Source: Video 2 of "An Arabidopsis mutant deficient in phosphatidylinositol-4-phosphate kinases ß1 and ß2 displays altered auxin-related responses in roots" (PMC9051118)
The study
The authors compare roots of wild-type Arabidopsis thaliana (Col-0) seedlings with those of the double mutant pi4kß1ß2, which lacks two enzymes that make the membrane lipid PI4P. They examine root growth, auxin-related processes, membrane trafficking and the actin cytoskeleton.

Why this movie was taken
It is part of the gravistimulation test. Five-day-old seedlings on agar medium were rotated by 90° and followed on a horizontally mounted microscope (Zeiss LSM880) for about 12 h. This file shows one root of the pi4kß1ß2 mutant, as labelled; the wild type is in a separate movie. The image is greyscale, apparently transmitted light, with no fluorescent marker visible. It is a single view stitched from tiles (6 by 3), so the straight seams and brightness steps are not biological. The direction of gravity is not marked. There are 48 frames; the printed clock ends at 12:22:24, so frames are roughly 16 min apart if evenly spaced. Scale bar 200 µm.

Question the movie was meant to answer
How do the elongation of the root and the orientation of its tip change over time after the seedling is rotated?

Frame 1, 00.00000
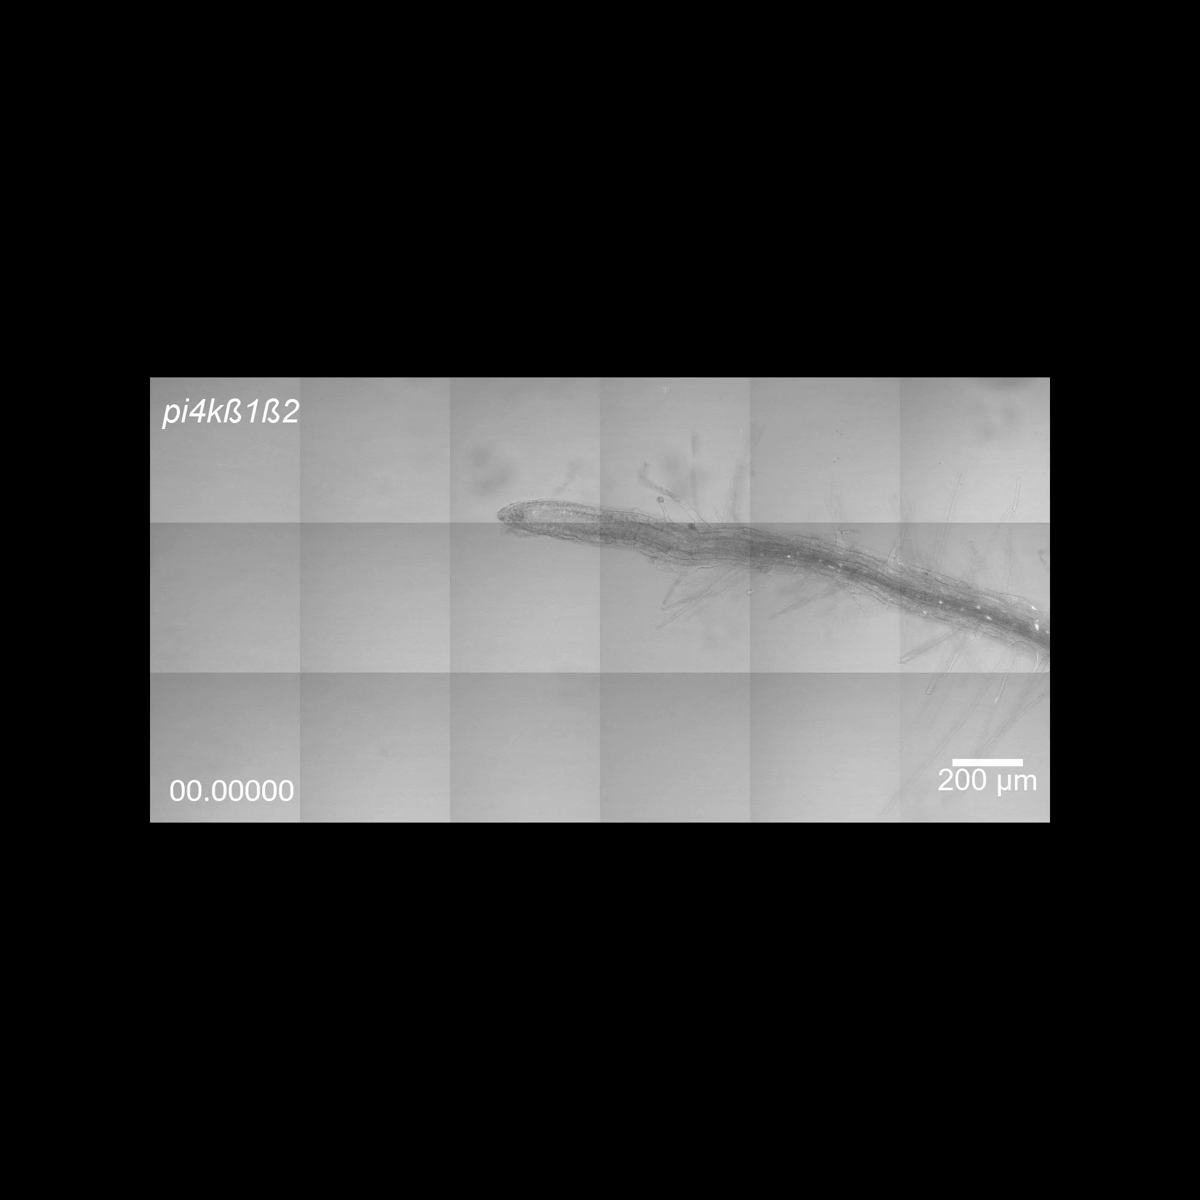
A five-day-old *pi4kß1ß2* root lies on agar, its tip free to grow across open medium. At the apex, the cap shields the meristem. Behind it, cells elongate and then mature, with epidermal cells putting out root hairs around the dark central stele. In Arabidopsis generally, starch-filled statoliths in the cap's columella cells settle after rotation, and PIN carriers shift auxin toward the new lower flank. Auxin restrains elongation there, so the upper flank outgrows it and the tip bends down. Carrier delivery depends on membrane trafficking, to which PI4P made by PI4Kß1 and ß2 contributes at the trans-Golgi network. The movie asks how well a root lacking both enzymes elongates and reorients.

At the clock's start, the apical few hundred micrometres are nearly straight, with no hook at the tip. The gentle waves farther back record earlier growth, since mature cells no longer elongate. Clear hairs begin only about 450 µm behind the tip, and some blurred ones may lie closer. Differentiation this near the apex suggests a short growth zone and perhaps slow elongation, though one frame gives no rate. The dark granular patch inside the cap is probably the starch-bearing columella, but single statoliths cannot be followed and nothing reports auxin. Gravity's direction is unmarked, so later bending must be judged against this starting axis.

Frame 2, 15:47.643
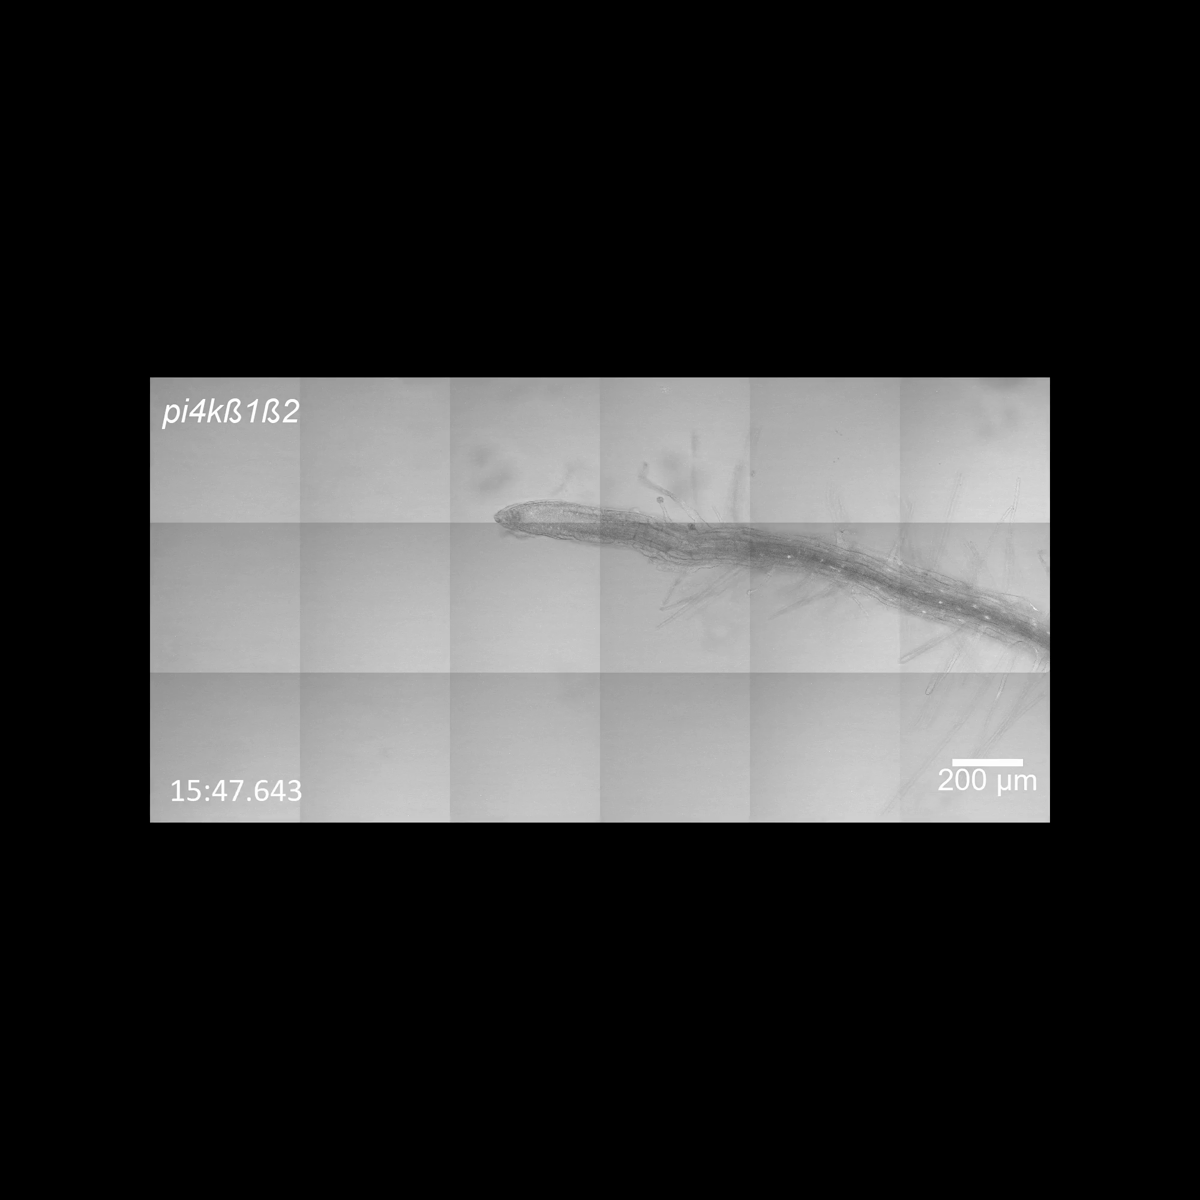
The root is elongating slowly and has not yet begun a clear gravitropic bend. Over nearly 16 min the cap moves ahead by about 10 µm along its original line, while the mature stele and the ends of the older root hairs stay in place. Growth is therefore confined to the region near the apex, as expected if cells leaving the meristem lengthen and push the cap forward. That implies roughly 40 µm per hour, but the displacement is so small that this is a rough first estimate. It fits the slow elongation suspected earlier.

The apical axis shows no angular change beyond measurement error, so there is no sign yet that one flank is outgrowing the other. That does not show that gravity sensing has failed: in Arabidopsis generally, statoliths settle within minutes, but auxin redistribution and differential elongation take longer to produce a visible curve. Statolith sedimentation and auxin transport could already be under way here, unseen without markers.

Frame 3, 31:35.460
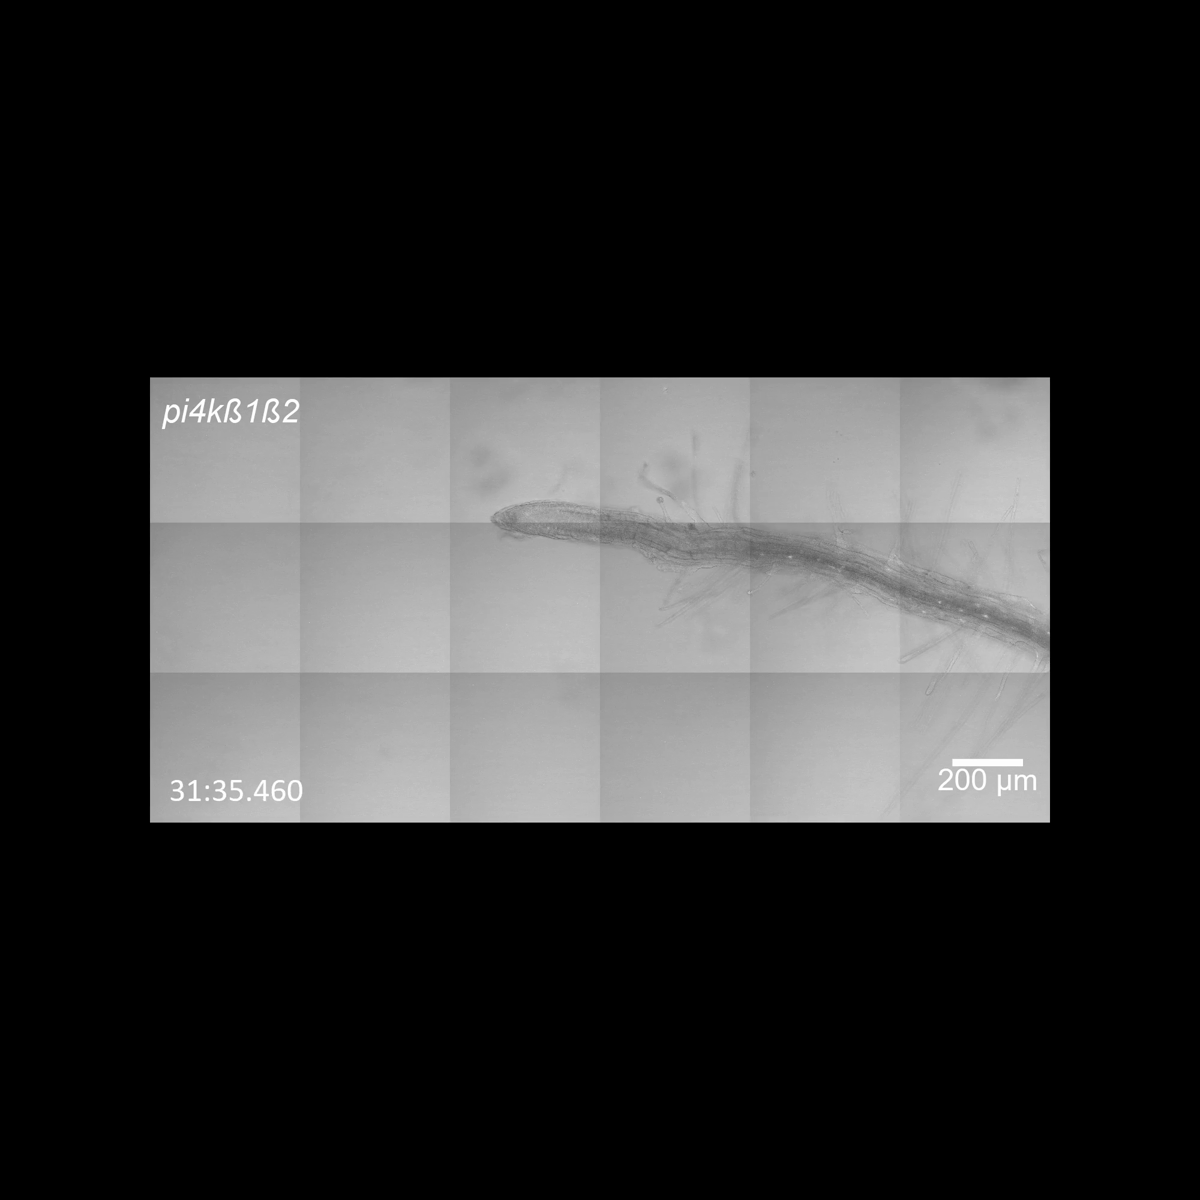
The root keeps elongating slowly: the cap advances by roughly another 10 µm in about 16 min, matching the previous step and strengthening the estimate of about 40 µm per hour. The bright spots in the mature stele and the tips of the older hairs beside it hold their positions, so the advance again comes from cells expanding nearer the apex. The altered sharpness of the older epidermal outlines is best read as a small focus or depth change rather than growth.

The extreme tip now lies a few micrometres to one side of its former line, toward the lower side of the view. The sideways shift is largest in the apical 100 µm or so and fades to nothing within about 250 µm of the tip. That pattern fits a first trace of unequal elongation between the flanks better than settling of the whole young root, although a slight tilt of the apex alone is still possible. About half an hour in, the apex has turned by only 2-3°. Any auxin asymmetry has therefore not yet produced a clear curve, and a delay specific to the mutant cannot be judged from this root alone.

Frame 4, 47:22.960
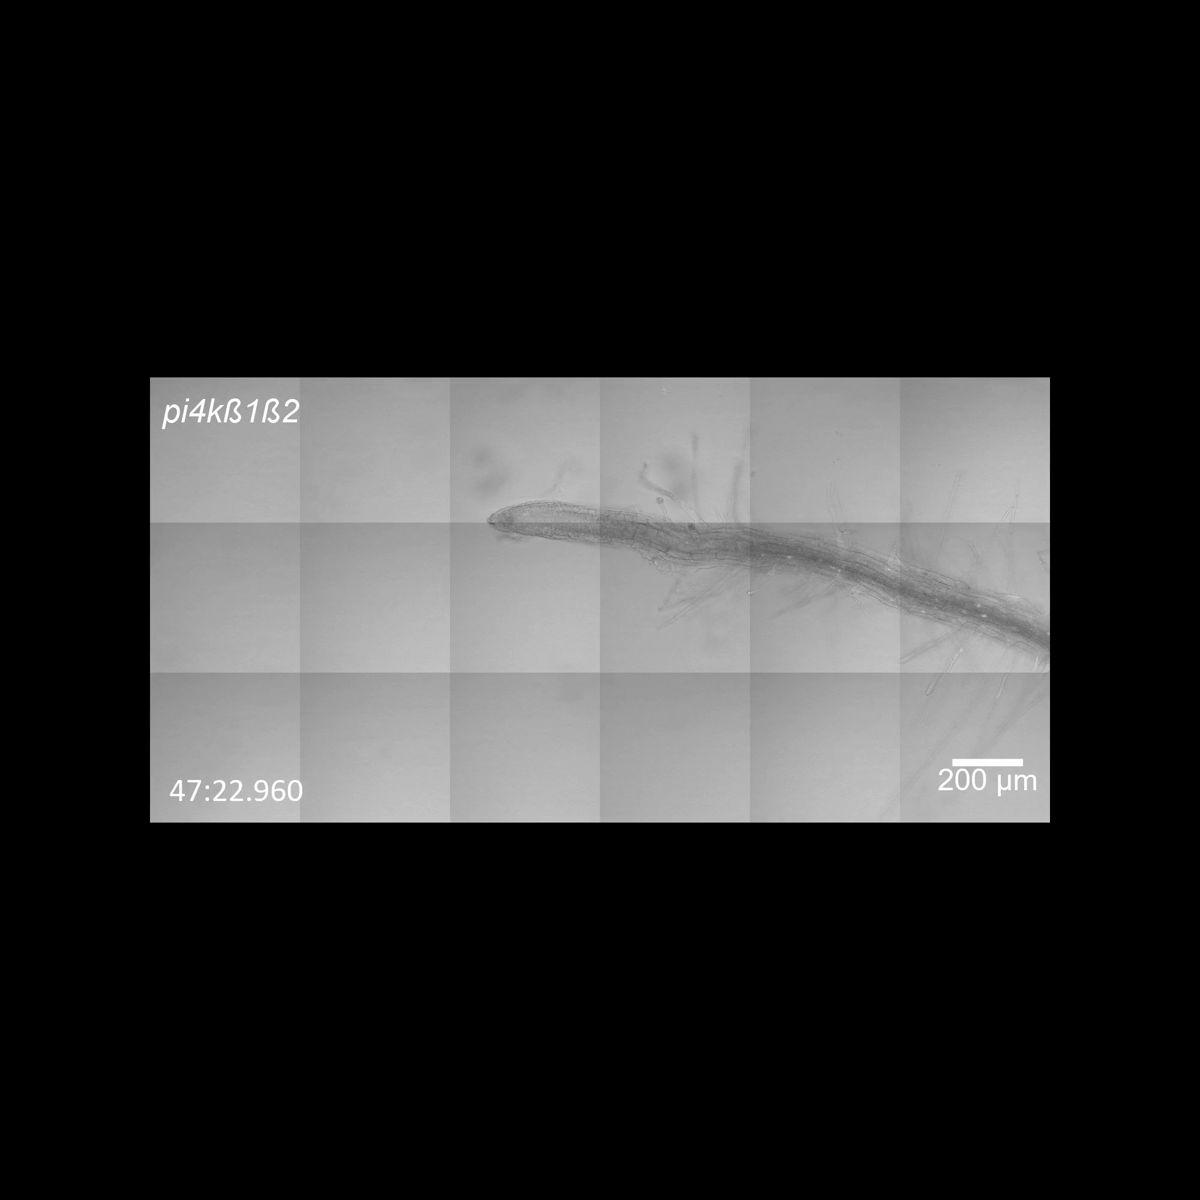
The root is still extending slowly, and its tip may be starting to turn, although it has no clear bend yet. The cap advances by roughly another 10 µm, the third similar step, so elongation is steady at about 40 µm per hour. The mature root and the end of a long hair beside it stay in place. Some bright spots in the stele fade while others sharpen, which fits a focus change rather than growth.

The extreme tip has moved a few micrometres farther toward the lower side of the view, in the same direction as before, while the tissue just behind it shifts less. A repeated, tip-weighted drift makes unequal flank elongation somewhat more plausible than simple settling of the whole root. If so, auxin is probably beginning to restrain growth on that flank, but the deflection is only slightly above measurement error. Slow elongation would itself make any curve build up slowly, even if sensing and auxin redistribution work normally.

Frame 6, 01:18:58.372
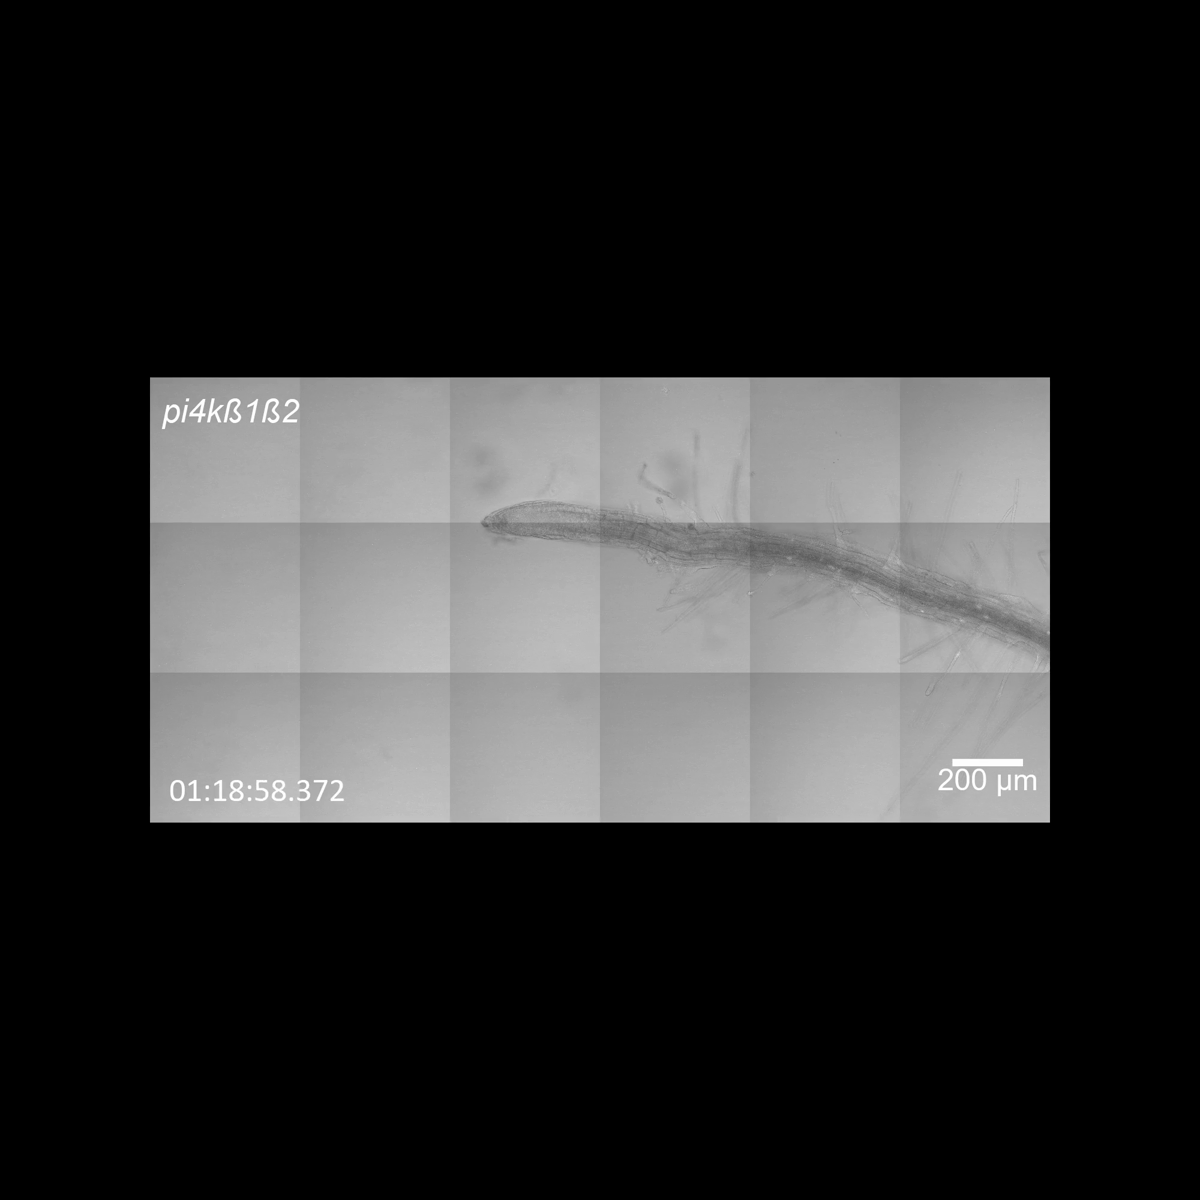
The root keeps elongating at an almost unchanged pace, and its apex is probably beginning a very shallow turn, now about 6° from the start. The cap advances about 20 µm in 32 min, again close to 40 µm per hour, without a pause or a surge. The extreme tip has shifted a few more micrometres toward the lower side of the view, continuing the earlier drift. That modestly favours the upper flank slightly outgrowing the lower, as asymmetric auxin would produce, and there is still no hook. Steady advance with so little turning suggests that the flank growth difference is still small.

About 400 µm behind the tip, epidermal cells are starting new root hairs on both flanks: a pair of finger-like outgrowths appears on the upper flank, and short bulges on the lower. Hairs normally grow out as epidermal cells stop lengthening, so these probably mark the rear edge of a short growth zone. Farther back, the blunt end of a long hair holds its place. Root hairs still growing in Arabidopsis typically lengthen by about a micrometre or more per minute (PMC3792037), so this hair has most likely finished growing.

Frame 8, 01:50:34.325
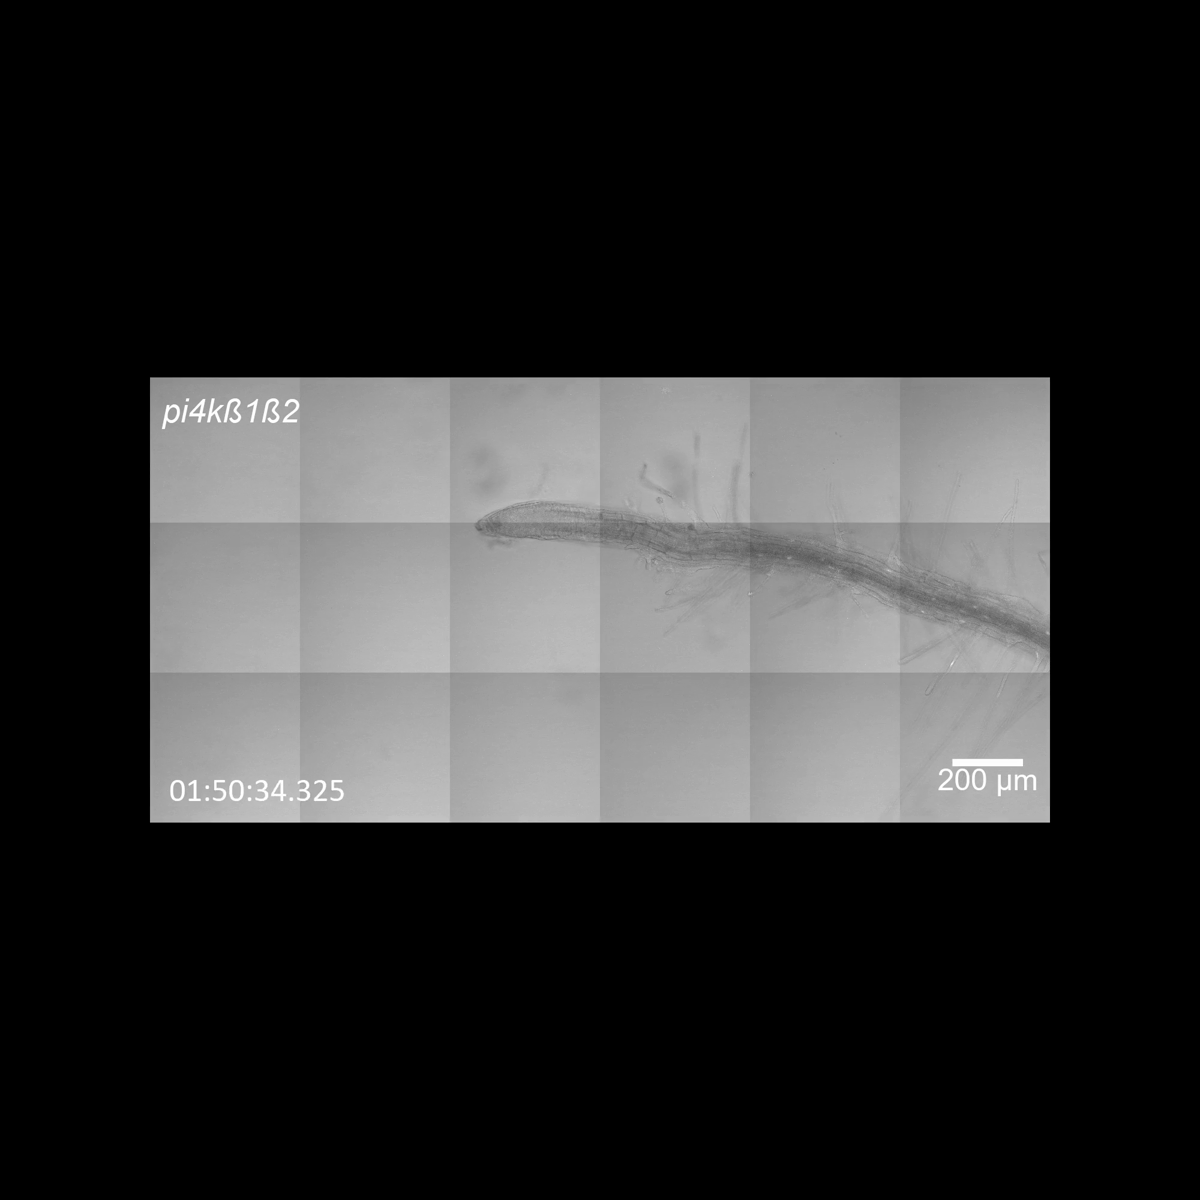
The root's apex is now probably curving, still gently, while elongation holds at roughly 35 µm per hour. The cap advances by nearly 20 µm and shifts about 8 µm toward the lower side of the view, in small steps the same way. Sideways movement is now a larger share of its travel than before, and the outer flank of the apex looks more convex. Together these strengthen the case for unequal flank elongation over simple settling, although no hook has formed.

The fine strand beside the root, about 170 µm behind the tip, moves forward almost as far as the cap, whereas a dark mark on the mature surface some 600 µm back stays put. If the strand is attached, most elongation occurs between them, so a small flank difference there would swing the whole apex. Auxin restraining the inner flank is the likely cause, but remains unseen. The new hairs on both flanks lengthen by roughly 10 µm while the older ones do not, so tip growth is confined to freshly differentiated cells and so far shows no bias to one side.

